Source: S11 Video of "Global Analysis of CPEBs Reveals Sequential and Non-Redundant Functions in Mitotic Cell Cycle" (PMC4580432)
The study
CPEBs are RNA-binding proteins that bind a short sequence, the CPE, in the 3'UTR of some mRNAs and regulate their poly(A) tail length and translation. The authors deplete each CPEB in human HEK-293 cells and follow division, reporter translation and poly(A) tails.

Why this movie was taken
It is the mutated-CPE condition of the live reporter experiment. Cells stably carry two reporters: a destabilised GFP (half-life about 2 h) with a cyclin B1-derived 3'UTR whose CPEs are mutated, and a destabilised RFP (half-life about 8-12 h) with a control 3'UTR. Brightness reports the amount of each protein. Live spinning-disk confocal imaging; the methods give one image every 10 min, but no clock or scale bar is visible. The frame has two greyscale panels side by side, apparently the same field in the two channels; which is GFP and which RFP is not labelled.

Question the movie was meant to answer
How do GFP and RFP levels behave over time, including around any cell division, when the GFP mRNA lacks working CPEs?

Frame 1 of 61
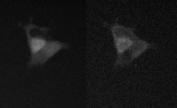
These HEK-293 cells carry two competing readouts of gene expression, each a balance between translation and protein decay. CPEBs normally bind CPEs in the cyclin B1 3'UTR and, through the poly(A) tail, can repress or promote translation; in other systems, such as maturing frog oocytes, this switches cyclin B1 synthesis on for M phase. Here the CPEs on the GFP mRNA are mutated, so GFP should escape that control, while RFP with its control 3'UTR reports general expression. With a half-life of about 2 h, GFP should reveal a change in synthesis quickly; RFP, at 8-12 h, smooths it out. The test is whether GFP still changes independently of RFP around a division.

At the start the reporter-expressing material is a small, flattened, angular patch with thin adherent processes, which fits interphase; nothing has rounded up for mitosis. Both proteins are already present, so both mRNAs have been translated. A compact, brighter domain sits against dimmer material in both channels, probably a cell with higher expression or greater thickness overlapping a neighbour, though a reporter-rich nucleus within one cell is possible. The dimmer areas differ between channels, so the two reporters are not distributed identically. Cell number and channel identity remain uncertain.

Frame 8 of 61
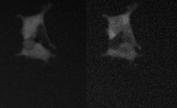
The cells are remodelling their contacts and spreading as a small colony, with no convincing mitosis. The compact, bright cell stretches upward, then flattens into a broad, angular body anchored by several processes, one reaching down beside its neighbours. Such reshaping probably reflects actin-driven protrusion and adhesion turnover in interphase. Neighbours shift around it without a clear sequence of rounding and cleavage.

Boundaries now resolve at least three, probably four, cells, so the bright domain in my first note was a cell, not a reporter-rich nucleus. The cells carry different reporter ratios: one is nearly absent in the left channel but faintly present in the right, while a rounded neighbour shows the reverse. Expression of the two reporters therefore varies separately from cell to cell.

The spreading cell dims in the left channel but holds or slightly brightens in the right. Thinning alone should lower both, so the left reporter may have fallen relative to the right, though overlap, bleaching or unequal background could contribute. This is no evidence of division-linked control.

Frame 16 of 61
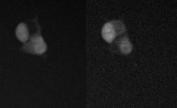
The two brightest cells are rounding up one after the other, probably for mitosis. The lower pair first contracts and spreads again. From frame 13 the lower bright cell pulls in its processes and becomes a ball; the upper one follows by frames 15–16. Loss of adhesion and cortical actomyosin tension would explain the shape. Their neighbours are drawn in too, so collective contraction contributes, but it would not explain a second change: the right-channel reporter spreads evenly through each cell. Over the middle of the lower cell the left-to-right ratio drops from about 1.5 to 1.2 between frames 12 and 13, and in the upper cell from about 0.9 to 0.7 between 14 and 15. The simplest reading is that the nuclear envelope has broken down and a reporter previously kept out of the nucleus has mixed in. No cleavage is visible yet.

In the lower cell both reporters brighten on rounding, as a thicker cell would. In the upper cell the right channel brightens while the left barely changes, so neither shows a rise specific to the left. The two fainter neighbours keep opposite reporter ratios: one is nearly absent on the left, the other on the right.

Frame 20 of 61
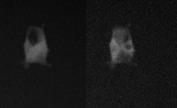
The lower bright cell divides. In frame 17 it is elongated and pinched into two lobes, and by frame 18 a small round zone in its lower half excludes the right-channel reporter again, as expected when a daughter rebuilds its nuclear envelope. Counting from full rounding at frame 13, cleavage comes after about 40 min.

The upper bright cell is a smooth sphere in frames 17–18 with no nuclear zone, so it is probably in M phase as well. It opens out in frame 19 and flattens against its neighbours by 20; its furrow is not resolved. The dim, right-rich neighbour has also become a smooth dome without a dark nucleus, perhaps a third cell entering mitosis. By frame 20 the group is re-adhering at two basal corners with a concave edge between them, as contractile actomyosin would produce.

Both reporters fall modestly in total while the cells are compact, probably because thick cells leave more of their volume outside the optical section. Their ratio stays at about 0.8–0.9 through the cleavage. If the left panel is GFP, which its spread through the whole cell suggests, the mRNA without working CPEs gives no visible GFP pulse at division.

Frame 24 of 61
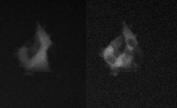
Daughters of the first division settle into interphase while a third cell divides. Small round zones that exclude the right-channel reporter stand out in at least three cells in frames 21–22. These are probably newly rebuilt nuclei: they appear in cells that were evenly filled a few frames earlier. Two of them lie in adjacent cells bright on the left, fitting the pair from the cell that cleaved in frame 17. The left reporter also fills the nuclei, as a protein small enough to pass nuclear pores would; about 40–60 kDa is the usual effective limit (PMC9437005), above a single GFP.

The right-rich, left-poor neighbour is a perfect disc with no nuclear zone through frame 22. In frame 23 two left-poor bodies replace it, so it has probably cleaved within one ten-minute step, though the furrow itself is not caught.

By frame 24 the cells flatten and curve around this pair, and the upper-right one tapers into a long process. The lower-left cell is bright on the right and modest on the left, a ratio like that of the upper cell that rounded earlier, so it is probably one of its daughters. The overall reporter ratio stays near 0.8, without a step at this division either.

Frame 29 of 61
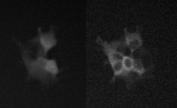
The divisions have finished and the colony is back in interphase. Six cells containing the right-channel reporter now show a dark, round nucleus, against three such cells before rounding. They fall into pairs: two left-rich cells on the right of the colony, two right-rich cells at the left and center, and two that are nearly empty on the left. Each pair resembles one of the three mothers in its reporter ratio, so all three mothers probably divided, including the upper bright cell whose furrow was not resolved. The left-rich neighbour that carries little right-channel signal still lies among and beneath them.

The two left-rich sisters, joined in a continuous strip in frames 26–27, draw apart by frame 29 as each retracts its facing end, although a fine strand still crosses the gap on the right. This is probably a cell contact shrinking under actomyosin tension.

The lower-right sister compacts and brightens in both channels by frame 29, as thickness predicts. If the right reporter is a DsRed-type tetramer, its size would explain the exclusion and make that panel RFP; the variant is not stated.

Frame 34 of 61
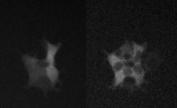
The two left-rich sisters rebuild the contact between them, and the colony stays in interphase. The upper-right cell extends back toward the lower-right one. Their narrow meeting point lengthens into a thin neck by frames 32–33, then thickens into broad contact by frame 34. The neck resembles a cytokinetic bridge, but each cell already has its own dark nuclear zone, they divided more than two hours earlier, and the neck widens rather than pinching off. It is more likely a remade junction.

The lower-right cell lengthens downward from frame 32 and, with the two right-rich cells at the left and center, forms an arch around the left-rich neighbour. That neighbour carries left-channel reporter but little of the right, so the void seen there on the right is not empty space. Tension between the two anchored ends probably shapes the arch.

Over their nuclei, both left-rich sisters keep a left-to-right ratio near 1.8–2, while the right-rich cell at the left stays near 0.7–0.8. About three hours after the first cleavage, each pair still carries its mother's reporter balance, with no sign of a translational switch.

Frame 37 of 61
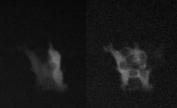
The colony stays in interphase and is being drawn out between its anchorage points. The left cell narrows into a slanting arm ending in a small splayed foot from frame 36, probably a protrusion that has gripped the substrate and is now under tension. The upper-right cell shortens and broadens onto its lower-right sister, consolidating their contact.

The arch closes partly in frame 35, then reopens with straighter legs by frame 37. Its crossbar is the second right-rich daughter, with its own dark nuclear zone, so the arch is a chain of three cells held between two feet. The left-rich neighbour still fills the space beneath it. Nuclear exclusion persists in several cells, with no mitotic rounding or furrow.

The left cell dims in both channels in similar proportion as it is drawn out, so thinning is a sufficient explanation and neither reporter needs to have been lost faster. The right-hand sisters stay bright on the left, so there is no colony-wide switch.

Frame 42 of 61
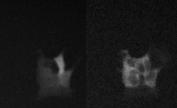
The colony stretches against its anchorages, then lets go and contracts, with no new division. Thin, taut processes extend from the lower corners by frame 39. The lower-right one is gone by frame 40, and the upper-left arm and lower-left foot shorten through frames 41–42, leaving a boxier cluster. Adhesions probably failed one by one under actomyosin tension.

Spreading lays the six nuclei out clearly on the right by frame 39. The two at the top lie where the left channel is nearly empty, as expected of the two daughters of the left-poor cell that cleaved around frame 23; they support that division. In frame 42 one large rounded outline replaces two stacked zones at lower left; overlap is likelier than nuclear fusion, though early mitotic rounding is possible.

The two left-rich sisters begin to diverge. The upper-right one brightens on the left as it narrows and keeps a high left-to-right ratio, while the lower-right one dims on the left but holds on the right, its ratio falling from about 1.8 to 1.4 since frame 34. Thickness should move both channels together, so GFP loss outpacing synthesis in one sister is possible if left is GFP; focus could still contribute.

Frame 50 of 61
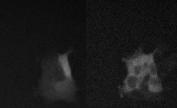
The colony finishes contracting and re-spreads, still in interphase. The upper-left arm shortens through frame 47, a thin process reaches down from the lower right, and by frame 49 the cells stand on two splayed feet around the reopened arch. New adhesions have probably restored traction while old ones let go; the lower-right process is gone by frame 50.

The large lower-left outline keeps its dark center, so it is probably a nucleus with an intact envelope, not the mitotic rounding I allowed for in frame 42. It narrows in frame 49 and rounds again by 50, as a nucleus squeezed by cell stretching might. A second dark zone reappears above it in frame 47, supporting overlap.

The lower-right cell dims on the left while staying bright on the right; thickness alone cannot explain that. If left is GFP, turnover may be outrunning synthesis, though bleaching or focus could contribute. The upper-right cell stays much brighter on the left, and no division accompanies the change.

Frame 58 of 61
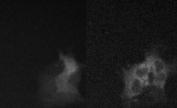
The colony draws into a rounder, more tightly packed group and remains in interphase. The upper-right cell shortens, throws a process outward in frames 51–54, has withdrawn it by 56 and broadens against its neighbours by 57–58, probably as its grip fails and contacts take over. Dark nuclear zones persist in at least four cells, so their envelopes are probably intact; none shows a furrow. The upper-right cell's left-channel brightness overlies its dark zone on the right, supporting a left reporter that enters the nucleus.

The left-rich neighbour reaches upward as a strip by frames 55–58, filling the gap that stays dark on the right. The lower-right cell beside it is now dark on the left over its own nucleus. Its earlier left signal also lay over that nucleus, so the strip does not account for the loss. Its left signal roughly halved in about 2 h between frames 34 and 47 and kept falling, while the right changed little. That pace fits GFP with a 2 h half-life whose synthesis has fallen, if left is GFP.

Its sister stays bright on the left, with a ratio near 1.7–2 throughout. The fall is therefore particular to one cell, hours after its birth, and is not a mitotic response.

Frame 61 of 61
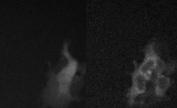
The colony swaps compaction for elongation, still in interphase. The upper-right cell sends a process outward that grows long and curved by frame 61 and shows faintly in the right channel too, while the lower-left cell extends a foot the opposite way. Probably new adhesions at both ends pull the group taut, and the lower-right cell separates from its neighbours as a gap opens between them. Its dark nuclear zone persists, as do at least two on the left; the upper-right one fades, perhaps by thinning or focus.

The left-rich strip fills the gap that is dark on the right. Beside it, the two sisters of the first division end far apart: the lower-right one has a left-to-right ratio near 0.7, the upper-right one near 1.8. They started alike, so reporter balance can drift within one cell generation. Persistent bright grains between the nuclei, on the right only, may be reporter aggregates or lysosomes.

Across roughly ten hours the three right-positive mother cells have probably become six, yet the left reporter shows no pulse relative to the right at those divisions. The clearest change in ratio came later and in a single interphase cell.

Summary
Each reporter's level reflects translation minus decay. CPEBs can adjust translation through CPEs, but these are mutated in the GFP mRNA, so GFP should escape that control. At ten minutes per frame, the movie covers 10 h.

Four HEK-293 cells first spread and remodel contacts. From about 2 h (frame 13) the lower bright cell rounds, and the right-channel reporter floods its center as if the nuclear envelope had broken down; the upper bright cell follows by 2 h 20–30 min. The lower cell pinches into two lobes at 2 h 40 min (frame 17), and nuclear exclusion returns from frame 18. A third, left-poor cell is a smooth disc at 3 h 30 min and is replaced by two bodies at 3 h 40 min (frame 23). By frames 25–27 the three right-positive cells have become six, in pairs that match the mothers in reporter ratio. I infer three divisions; only the first shows a pinched cell.

For the rest of the movie the colony stays in interphase: contacts shrink and recover, anchorages fail and re-form, and the group finally elongates.

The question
With the CPEs mutated, the left reporter shows no pulse relative to the right around division. The left panel is probably GFP, because it enters nuclei and can fall within about 2 h, though it is unlabelled. The summed left-to-right ratio falls from about 1.1 to 0.83 in the first 80 min, mainly because the right reporter rises, then stays between 0.8 and 0.9 from frame 9 through the divisions to about frame 23. Both totals drop by roughly a quarter between frames 11 and 19, as the cells compact, and recover as they spread, so optical sectioning is a likely cause.

In the study's companion control movie, the same ratio instead rises from about 1.9 to 2.4 before the first rounded cell divides. The left channel there clips, so its level during mitosis itself cannot be read. The contrast fits CPE-dependent synthesis of GFP ahead of M phase, but it is one small field each, without absolute calibration.

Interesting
1. Sister cells inherit a reporter ratio, then can drift apart. The two left-rich sisters both have ratios near 1.8–2 at 5 h (frame 31). The lower-right one then falls to about 0.7 by frame 61, its left signal roughly halving in 2 h (frames 34–47) while the right changes little; the other stays near 1.8. This could be reduced synthesis of a short-lived GFP, or faster decay. I am fairly confident of the fall, not its cause. Single-cell mRNA counts and a translation block would separate these.

2. The right reporter works as a nuclear-envelope clock. It is kept out of interphase nuclei, mixes through rounded cells, and is excluded again in daughters (frames 13–22). A larger or multimeric protein would explain it; passive passage is usually limited to about 40–60 kDa (PMC9437005). I am fairly confident of the pattern. A DNA dye and a monomeric RFP would test it. The mixing also lowers the left-to-right ratio at the cell center during mitosis, so whole-cell totals are the safer measure.

3. Bright grains lie between nuclei on the right only (frame 61). They could be RFP aggregates or reporter in lysosomes, which would distort RFP as a reference; autofluorescence is possible. I am unsure. LAMP1 co-labelling, lysosome inhibition and reporter-free cells would distinguish these.

